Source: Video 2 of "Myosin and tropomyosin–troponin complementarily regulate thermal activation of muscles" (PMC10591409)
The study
The authors use an infrared laser to warm isolated skeletal myofibrils and purified muscle proteins under the microscope, and compare skeletal and cardiac thin filaments on skeletal or β-cardiac myosin, with and without calcium.

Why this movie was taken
It is the high heating level of an in vitro motility assay without calcium (relaxing solution, pCa 9, with ATP). There are no cells. The bright lines are thin filaments: rabbit skeletal actin labelled with rhodamine-phalloidin and carrying skeletal tropomyosin–troponin, on glass coated with unlabelled rabbit fast skeletal myosin fragment (HMM). Rhodamine also dims when warmed. The baseline is 23°C; heating lasts 2 s in these experiments, but its onset in this file is not stated. A yellow circle marks the laser focus (not visible in the first or last frame). The rise is 17, 16 and 14°C at 10, 30 and 50 µm from it. Single panel, 30 frames per second, clock 0 to 6.930 s. Scale bar 10 µm.

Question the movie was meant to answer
Does laser heating change the behaviour of the filaments in the absence of calcium, and if so when, where and how?

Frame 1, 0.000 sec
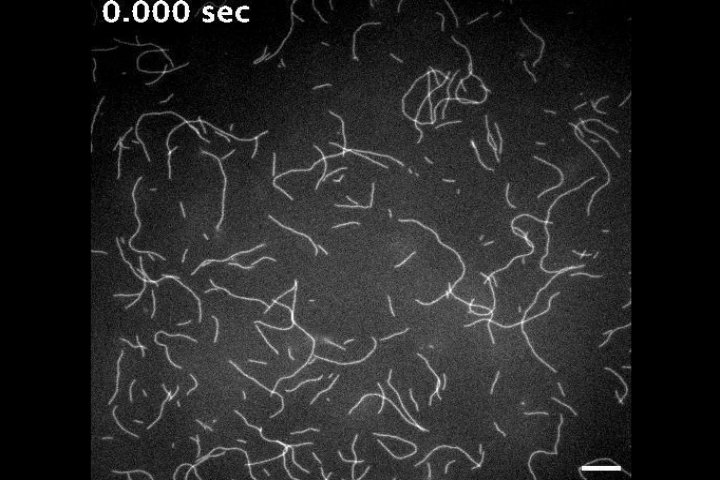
The thin filaments are lying on a bed of myosin motors in relaxing solution, with fuel but no calcium signal. Each bright line is an actin filament carrying tropomyosin and troponin. The unlabelled HMM heads beneath can hydrolyse ATP and, when they bind actin strongly, push the filament along the glass. In muscle, calcium binding to troponin lets tropomyosin shift across actin and expose the myosin sites. At pCa 9, other work shows that tropomyosin mostly sits where it blocks those sites, so the heads have ATP but little access to actin.

The experiment asks whether warmth alone can loosen this block. A rise of 14–17°C from 23°C would take the filaments to roughly 37–40°C, around or just above a rabbit's body temperature.

The filaments range from about a micrometre to tens of micrometres long, and many are bent or crossed. Most are sharp along their whole length, so they are held close to the HMM surface, probably by weak or sparse head attachments. One short filament blurs toward one end, which is probably loose in solution. The laser mark is absent, and I take this as the unheated, switched-off baseline, but a single frame cannot show whether filaments are gliding.

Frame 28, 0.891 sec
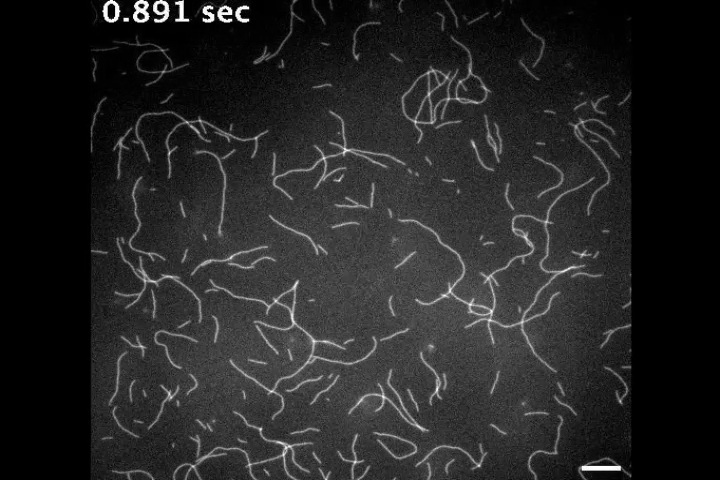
The thin filaments stay switched off: over almost a second, with ATP and myosin heads available, none of them shows sustained gliding. Active filaments on fast skeletal HMM typically travel several micrometres per second near this temperature, so gliding would be obvious here. Instead, the long filaments keep their bends and crossings, and their ends stay almost in place. This supports reading this period as the calcium-free baseline, with tropomyosin–troponin still blocking productive myosin binding. There is no laser mark and no general dimming of the rhodamine, so nothing suggests that heating has begun.

What movement there is looks thermal. Some short filaments and free ends flex or shift slightly without progressing, as expected if only scattered, weak attachments hold them. The filament that was blurred at one end becomes sharp along its length by about 0.46 s. It was therefore already held at its other end, and its loose part settled onto the surface, probably caught by HMM heads; this is landing, not gliding.

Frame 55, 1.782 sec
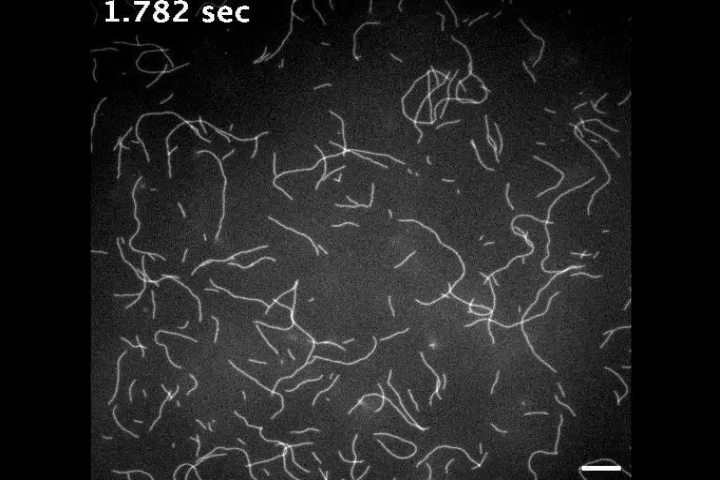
The thin filaments remain switched off. For another 0.9 s they stay bound to the HMM surface without gliding, so the calcium-free block has now held for almost 1.8 s with ATP present. The long filaments keep their bends, and the networks where they cross stay in place, whereas productive myosin strokes would pull them along their own lengths. There is still no laser mark or general rhodamine dimming, so this is probably still the 23°C baseline.

The remaining motion is local and has no consistent direction: short filaments and free ends flex or swing by about a micrometre or less, and one short, arched filament becomes slightly wavy without leaving its place. This fits thermal bending between attachment points. Brief weak binding by HMM heads could hold the filaments this way without driving them, although a few damaged, rigor-like heads could also act as anchors. Lack of motion alone cannot separate these two.

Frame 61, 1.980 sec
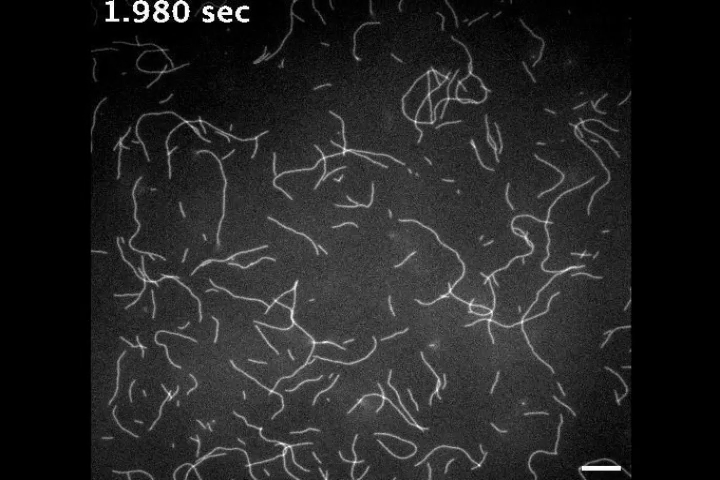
The thin filaments remain switched off, with no movement yet that could be a response to heat. Over these 0.2 s, active gliding at several micrometres per second would carry a filament only about a micrometre. A short interval like this is a weak test by itself, but it extends almost 2 s in which the long filaments have kept their bends and crossings. The laser mark is absent and the rhodamine is steady until this last frame, where background and filaments together lose about 1–2%, roughly ten times the usual loss per frame. That small, field-wide dip may be the first trace of warming, but until it the proteins were at baseline and calcium-free, with tropomyosin still limiting strong HMM binding.

The other changes are small and local. The loose lower end of one long filament comes partly into focus over about 2 µm and swings slightly, while the rest of that filament stays put. Elsewhere a loose, out-of-focus fragment shifts in the solution. Both probably reflect thermal motion near the surface, because a motor-driven filament would advance along its own length.

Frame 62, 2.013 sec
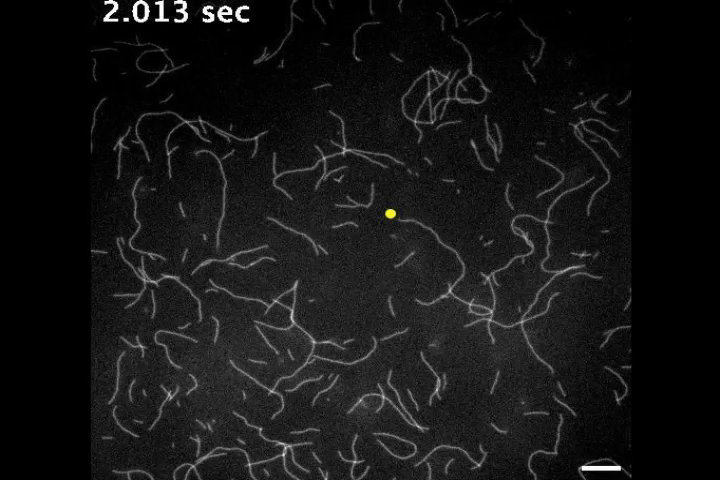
Heating has begun: the thin filaments and their HMM bed are warming, but the filaments have not visibly responded. The laser mark appears beside the end of a long filament, and the rhodamine on the actin dims abruptly across the field, along with the background. Because this dye dims when warmed, the drop works as a rough thermometer. In this one frame (33 ms) the background falls by about half near the focus and by about 40% beyond 60 µm, which fits the broad, shallow gradient, with a 14°C rise still expected 50 µm away. Bleaching would usually be more gradual; recovery after heating would help exclude it, along with filament loss.

The filaments keep their bends, crossings and end positions, including those near the focus. This does not show that the calcium-free block survives warming: even at 10 µm/s, a filament would advance only about 0.3 µm in this time. Warmth may already be loosening tropomyosin's hold and speeding the myosin ATPase cycle, but neither is visible here. The preceding 2 s now stand as the unheated baseline.

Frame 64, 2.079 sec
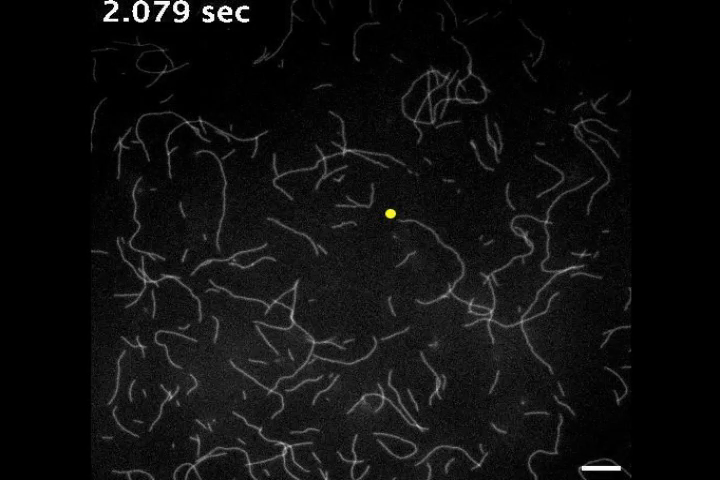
The thin filaments and HMM bed are still warming, but the calcium-free filaments show no clear gliding 66 ms after the laser mark appeared. The rhodamine on actin dims further at each step, along with the background, so the temperature rise is spread over several frames. The filaments keep their outlines as they fade, which fits temperature-dependent dye quenching rather than detachment from myosin.

Long filaments near the focus and far from it keep their bends and crossings. Most free ends and short filaments shift or flex by about half a micrometre or less, no more than the earlier thermal motion; one end of the arched short filament near the focus has moved about 0.8 µm, which is too little to call driven. Even at 10 µm/s, gliding would add only about 0.7 µm, so slow or scattered movement could be hidden. Tropomyosin may still be blocking the heads, or the first strokes may be too small to see.

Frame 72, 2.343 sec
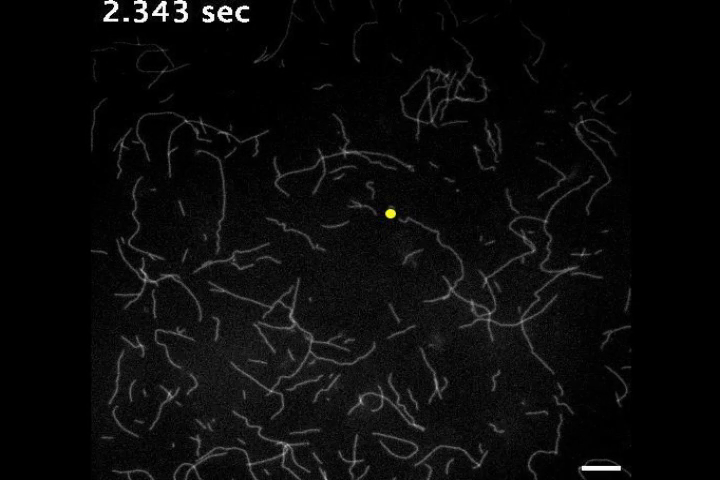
Warming has switched on the thin filaments without calcium: HMM heads now push them along their own lengths. Filaments closest to the focus begin to shift at about 2.11–2.15 s, only about 0.1 s after the laser mark appeared, and those 25 µm away follow at about 2.2 s. By now short filaments within that distance have advanced about 2–3.5 µm in different directions, at roughly 10 µm/s, which argues against flow or drift. Beyond about 35 µm most short filaments still only jiggle, so activation starts near the focus. Long filaments develop sharp kinks and waves, as expected when motors push one stretch against another that is still held. The filament ending beside the focus buckles this way, and so do some tens of micrometres away.

Heat has probably loosened tropomyosin–troponin's hold, letting heads bind strongly, while also speeding their ATPase cycle; partial release of the regulatory proteins from actin has also been proposed (PMC7179743). Faster cycling alone would not explain starting from a blocked state. A calcium shift or heat damage to the regulatory proteins remains possible; stopping on cooling would argue against damage.

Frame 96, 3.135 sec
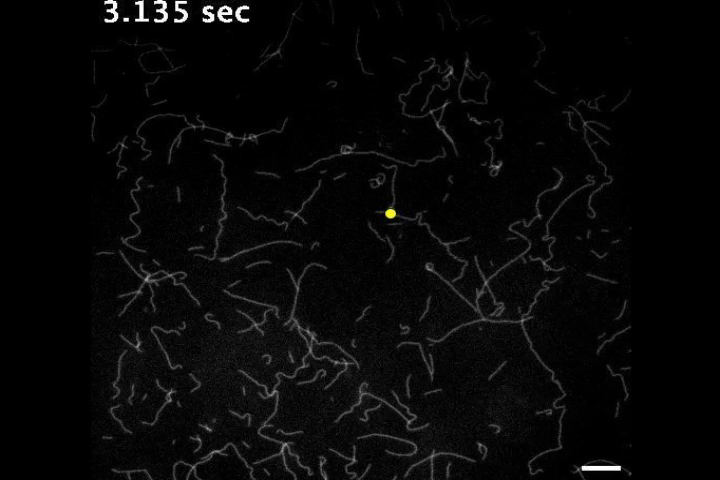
The warmed thin filaments now glide continuously without calcium, about 1.1 s after heating began. HMM heads must be completing repeated strokes, not a single shift. The freest filaments near the focus speed up from about 10 µm/s to about 15–20 µm/s while the rhodamine goes on dimming slowly, so the proteins are probably still warming. Above the focus, two overlapping filaments separate: one slides several micrometres along its arc while the other turns and runs toward the focus.

Where a leading end catches, perhaps on a damaged, rigor-like head, the motors behind keep pushing and curl the filament into hooks and tight rings. Long filaments crumple for the same reason, and the tangle above the focus opens out. The response weakens and comes later with distance: short filaments 35–65 µm away mostly stir only after about 2.35 s and then reach 5–9 µm/s, and those farther out manage about 3–4 µm/s. Because short, unhindered filaments show this decline too, anchoring of long ones cannot explain it all; less warming probably leaves more of each filament blocked.

Heat probably shifts tropomyosin enough for strong binding, and bound heads may help keep it displaced. Reversal on cooling remains untested.

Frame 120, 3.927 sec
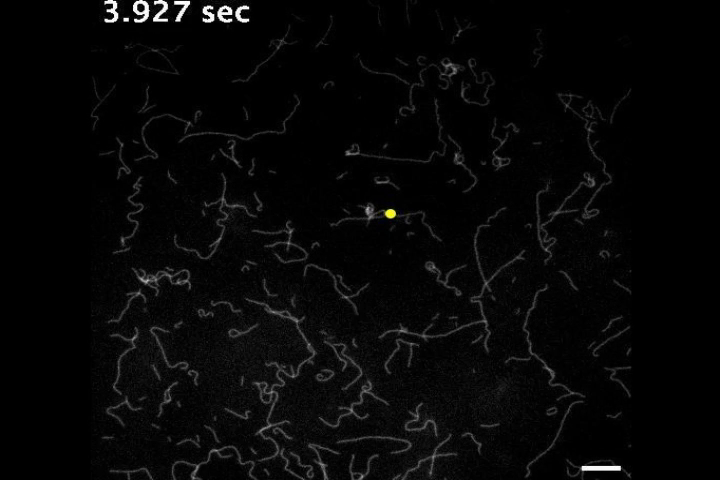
The thin filaments keep running without calcium through about 1.9 s of heating, so the warm state sustains repeated HMM strokes rather than a brief burst. The arched filament below the focus glides smoothly, its body following the curve its front has laid down. Both ends advance at about 19 µm/s, some 15 µm in 0.8 s, with no sign of fading. In the study's matching movie with calcium, heated filaments also run at about 20 µm/s, so the freest filaments near this focus are moving as if nearly fully activated. The motors stay supplied with ATP, and tropomyosin probably stays displaced while the proteins are hot.

At the focus, the filament arriving from the lower right slides past the mark, its tail drawn in behind it, while the one above winds into a coil beside the mark. Below right, a long straight filament pulls free of its crossing and bunches up behind its ringed end, as expected if that front is pinned. Even some 65 µm away a star-shaped tangle collapses into a knot, so activation reaches that far. Most filaments out there are slower, at 3–5 µm/s, and some zigzags stay in place. A 2 s pulse should end near 4.0 s, which will test reversal.

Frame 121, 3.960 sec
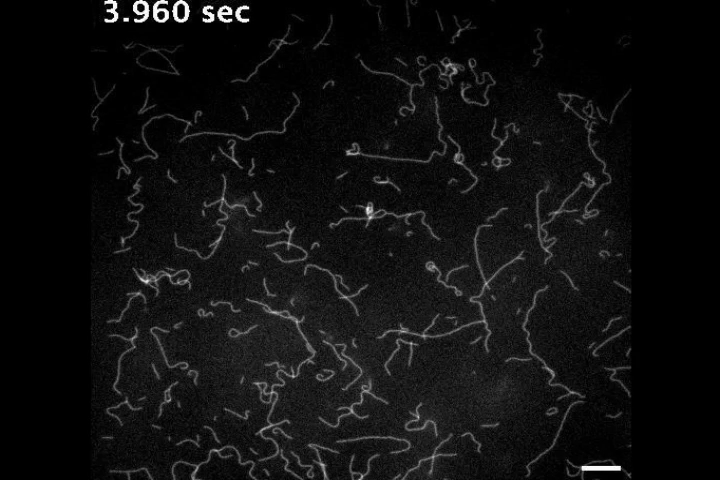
The heating has ended, and the thin filaments and their HMM bed are starting to cool, but in this first frame (33 ms) the motors have not yet stopped. The laser mark disappears about 1.95 s after it appeared, matching the 2 s pulse. The rhodamine on actin and the background both brighten abruptly across the field. That recovery weakens bleaching or filament loss as the main cause of the earlier dimming and supports warm quenching of the dye.

The filaments keep the hooks, rings and crumpled shapes the motors gave them, including the coil beside the former focus and the filament that had slid past it. Free ends near the former focus still advance about 0.4–0.9 µm, and full-speed gliding at about 19 µm/s would add about 0.6 µm. Heads therefore probably keep stroking at close to full speed while the proteins are still warm. If tropomyosin returns to its blocking position on cooling, gliding should stop over the next frames with these shapes left in place.

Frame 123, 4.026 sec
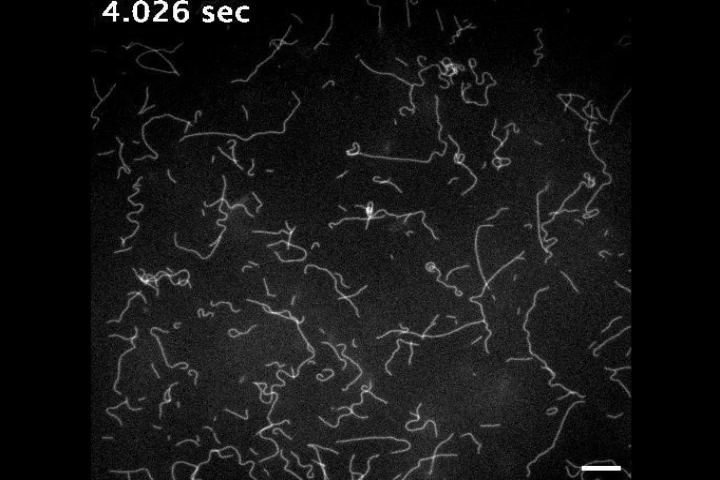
The thin filaments are slowing sharply as they cool, though 66 ms is still short for calling them switched off. Free-running filaments at about 19 µm/s would have advanced roughly 1.3 µm, but most ends move only about half a micrometre or less, and the arched filament below the former focus barely advances. The rhodamine on actin keeps brightening along with the background, so cooling is spread over several frames, as warming was.

Two small rings near the upper tangle open into hooks. Either the last HMM strokes are drawing their ends along, or the bent actin is springing back as heads let go; the frames cannot separate these. The coil beside the former focus and the crumpled filaments stay as the motors left them.

Falling temperature slows the myosin ATPase cycle and probably lets tropomyosin return toward its blocking position. Slower cycling could explain the slowing by itself; only a full, lasting stop would show that the block has returned.

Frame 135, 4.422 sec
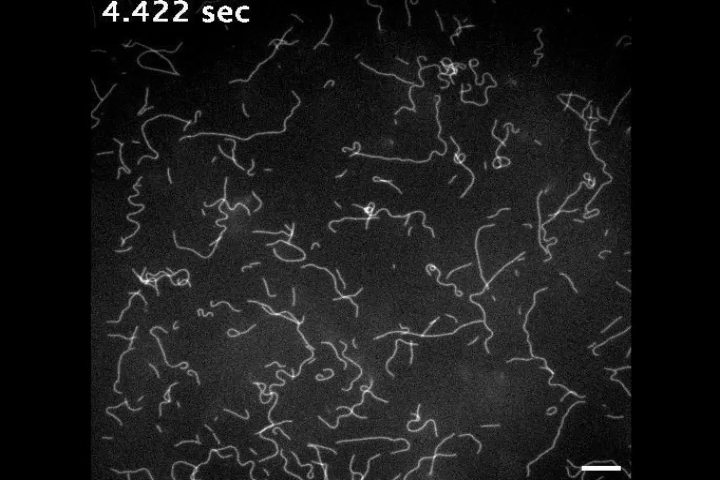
The thin filaments have switched off again on cooling: by about 4.1 s, some 0.15 s after the laser mark vanished, HMM heads no longer drive sustained gliding, and none resumes in the next 0.3 s. At the hot speed of about 19 µm/s, free-running filaments would have covered about 7 µm in this interval, yet most ends move by 1 µm or so at most, and the long bodies stay where the motors left them. Slower ATP cycling alone should still allow some micrometres per second at 23°C: in the study's matching movie with calcium, filaments slow on cooling but keep gliding at about 6–8 µm/s. So tropomyosin has probably returned to its blocking position. This reversal argues against lasting heat damage, though not against a brief calcium shift.

The small movements now look passive. Tight end-rings, including those above and to the right of the former focus, loosen into open hooks, and the arched filament's curled end opens out. Bent actin is probably springing straight as heads let go, which favours recoil for the earlier ring opening. Larger coils persist, probably held by crossings or scattered attachments.

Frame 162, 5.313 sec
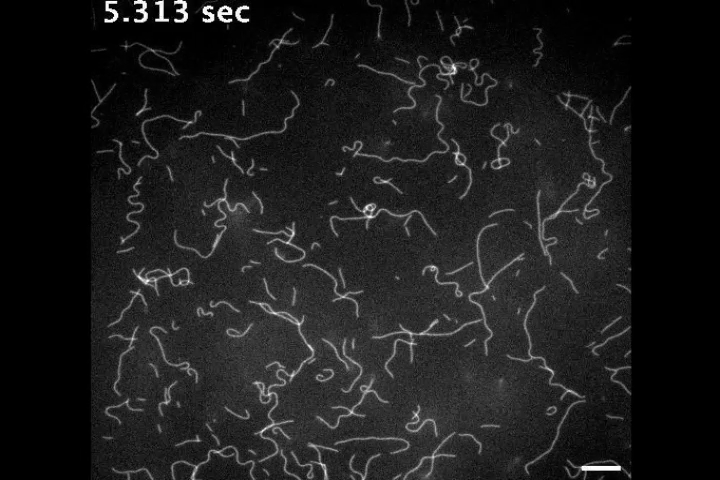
The thin filaments stay switched off, now about 1.35 s after the laser mark disappeared, so cooling has restored a lasting block and not just a pause. At the hot speed, free-running filaments would have covered about 17 µm in this 0.9 s, and uninhibited motors near 23°C should still move them about 5 µm. Instead, long bodies and crossings stay in place, which meets the test I set at 4.026 s: slower ATP cycling alone is not enough, and tropomyosin has probably returned to its blocking position.

The filaments continue to relax. The drooping arm of the coiled filament by the former focus straightens, mostly by about 4.9 s, and the curled tip of its other arm unbends, while neighbouring stretches hold still. This fits bent actin springing back as weakly attached heads let go; driven filaments would slide along their own paths. Tighter coils and distant zigzags persist, and so does the looped tip of the long filament above, so some attachments or crossings still hold the bends.

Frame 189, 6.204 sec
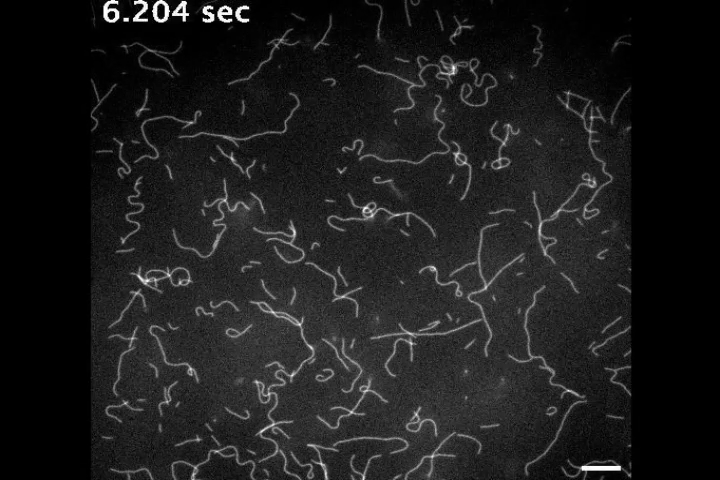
The thin filaments stay switched off 2.2 s after the laser mark disappeared, longer than the heating itself, so the calcium-free block holds once the proteins have cooled. No filament glides along its path: long bodies, crossings and most end positions stay in place. The rhodamine shows no further general brightening, suggesting that the temperature has settled.

What continues is slow shape relaxation. A cornered loop in the tangle far to the left rounds into a near circle, as a bent elastic filament does when its side attachments release. The ring-shaped tip of the long filament above the former focus opens into a wave. The left arm of the coiled filament swings into a smooth hook, mostly by about 5.7 s, and a short side piece on its right comes apart from it, either a break or a separate filament letting go.

Just above, a small looped filament opens, and by 6.2 s its tail blurs, probably lifting off the HMM. Such loosening fits weak, intermittent binding with ATP; a dense layer of rigor-like heads would probably hold these shapes fixed.

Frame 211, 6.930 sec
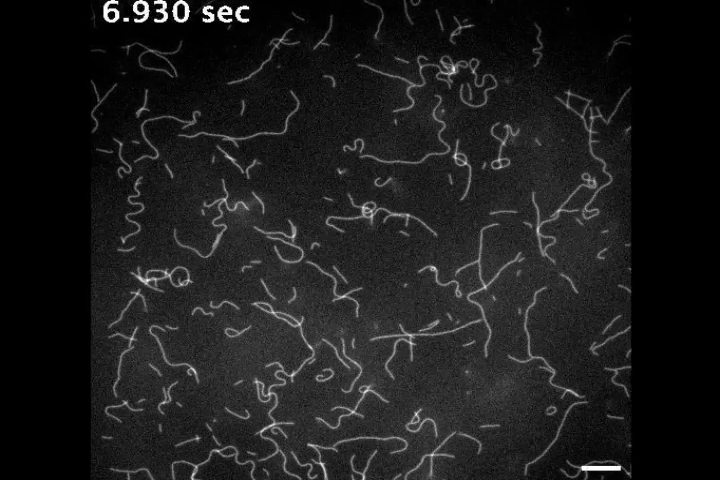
The thin filaments stay switched off to the end, almost 3 s after the laser mark disappeared. No filament glides along its path, and the long bodies and crossings stay in place.

Only passive relaxation continues, and it is now smaller. Left of the former focus, a short wavy filament uncurls at one end without its body advancing. A strand beside the coiled filament's right arm swings away into a hook by about 6.6 s, either a broken end or an overlapping filament letting go. The small filament above keeps a blurred, loose tail. Tight coils and distant zigzags persist, so some bends are still held.

Overall, heating turned the calcium-free filaments on within about 0.1–0.2 s near the focus and later and more weakly farther out, sustained repeated strokes, and cooling turned them off within about 0.15 s. This fits heat reversibly loosening tropomyosin–troponin's block on myosin binding. The frames cannot show that shift directly or exclude a transient calcium change, and without a second pulse repeatability is untested.

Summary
In this assay, myosin HMM heads use ATP to push thin filaments along glass, but only when tropomyosin–troponin lets them bind actin strongly. Without calcium, the filaments stayed switched off from 0 to about 2.0 s, showing only thermal flexing. Rhodamine dimming and the laser mark show that warming was under way at 2.013 s. Filaments nearest the focus first shifted at about 2.11–2.15 s, those 25 µm away at about 2.2 s, and they ran at about 10 µm/s. By 3.1 s the freest ones there glided at roughly 15–20 µm/s, and this continued until heating ended. Filaments that were held or blocked buckled into waves, hooks, rings and coils as motors kept pushing behind them.

The mark vanished at 3.960 s and rhodamine recovered, which supports warm quenching as the main cause of dimming. Filaments were slowing by 4.026 s and had stopped gliding by about 4.1 s. They stayed off until 6.930 s, while some bent filaments sprang partly straight.

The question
Yes: heating reversibly switches on calcium-free filaments. Frames from 0 to 1.98 s give the quiet baseline, 2.343–3.927 s show driven motion, and 4.422–6.930 s show its loss. Where: activation spans most of the field but is graded. It starts first and runs fastest within about 35 µm of the focus; free filaments 35–65 µm away mostly begin about 0.35–0.45 s after the mark and reach 5–9 µm/s, and those farther out about 3–5 µm/s. How: motion in several directions along filaments, with buckling, indicates motor force and argues against flow. In the study's matching movie with calcium, filaments glide at about 6 µm/s before heating and about 16–20 µm/s during it, with little fall-off with distance, and keep gliding after cooling. Slower myosin cycling therefore does not explain the stop or the weak distant motion here; heat probably loosens tropomyosin's block while also speeding the motors. Tropomyosin position and free calcium were not seen, and one pulse cannot test repeatability.

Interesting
1. Gliding lagged the mark by about 0.1 s near the focus and by several tenths of a second farther out, while rhodamine was still dimming. On cooling it stopped within about 0.15 s. This suggests a threshold temperature, perhaps sharpened by bound heads displacing tropomyosin cooperatively. The study's medium-heating movie supports it, with motion mainly near the focus, and so does the low-heating movie, with none. Earlier work on cardiac filaments found sliding above about 35°C (PMC7179743). I am fairly sure of the delay and unsure of its cause. Calibrated temperature over time, varied HMM density and unregulated actin would test this.

2. Distant filaments responded weakly although the calibrated rise falls only from 17 to 14°C between 10 and 50 µm. I am confident of the decline, since short, free filaments show it. A steep dependence of activation on temperature is likely; anchoring, motor density or uneven troponin–tropomyosin coverage could add the differences between neighbours, where some collapsed and others kept their zigzags. Uniform heating, labelled regulatory proteins and removal of rigor-like heads would separate these.

3. After cooling, rings and hooks opened for up to about 3 s while long bodies stayed in place. Stored bending was probably released through weak, intermittent attachments. I am fairly sure this was passive; a strand separating beside the central coil could be a break or an overlapping filament. Varying ionic strength and HMM density would test the attachments, and two-colour filaments would test for breakage.

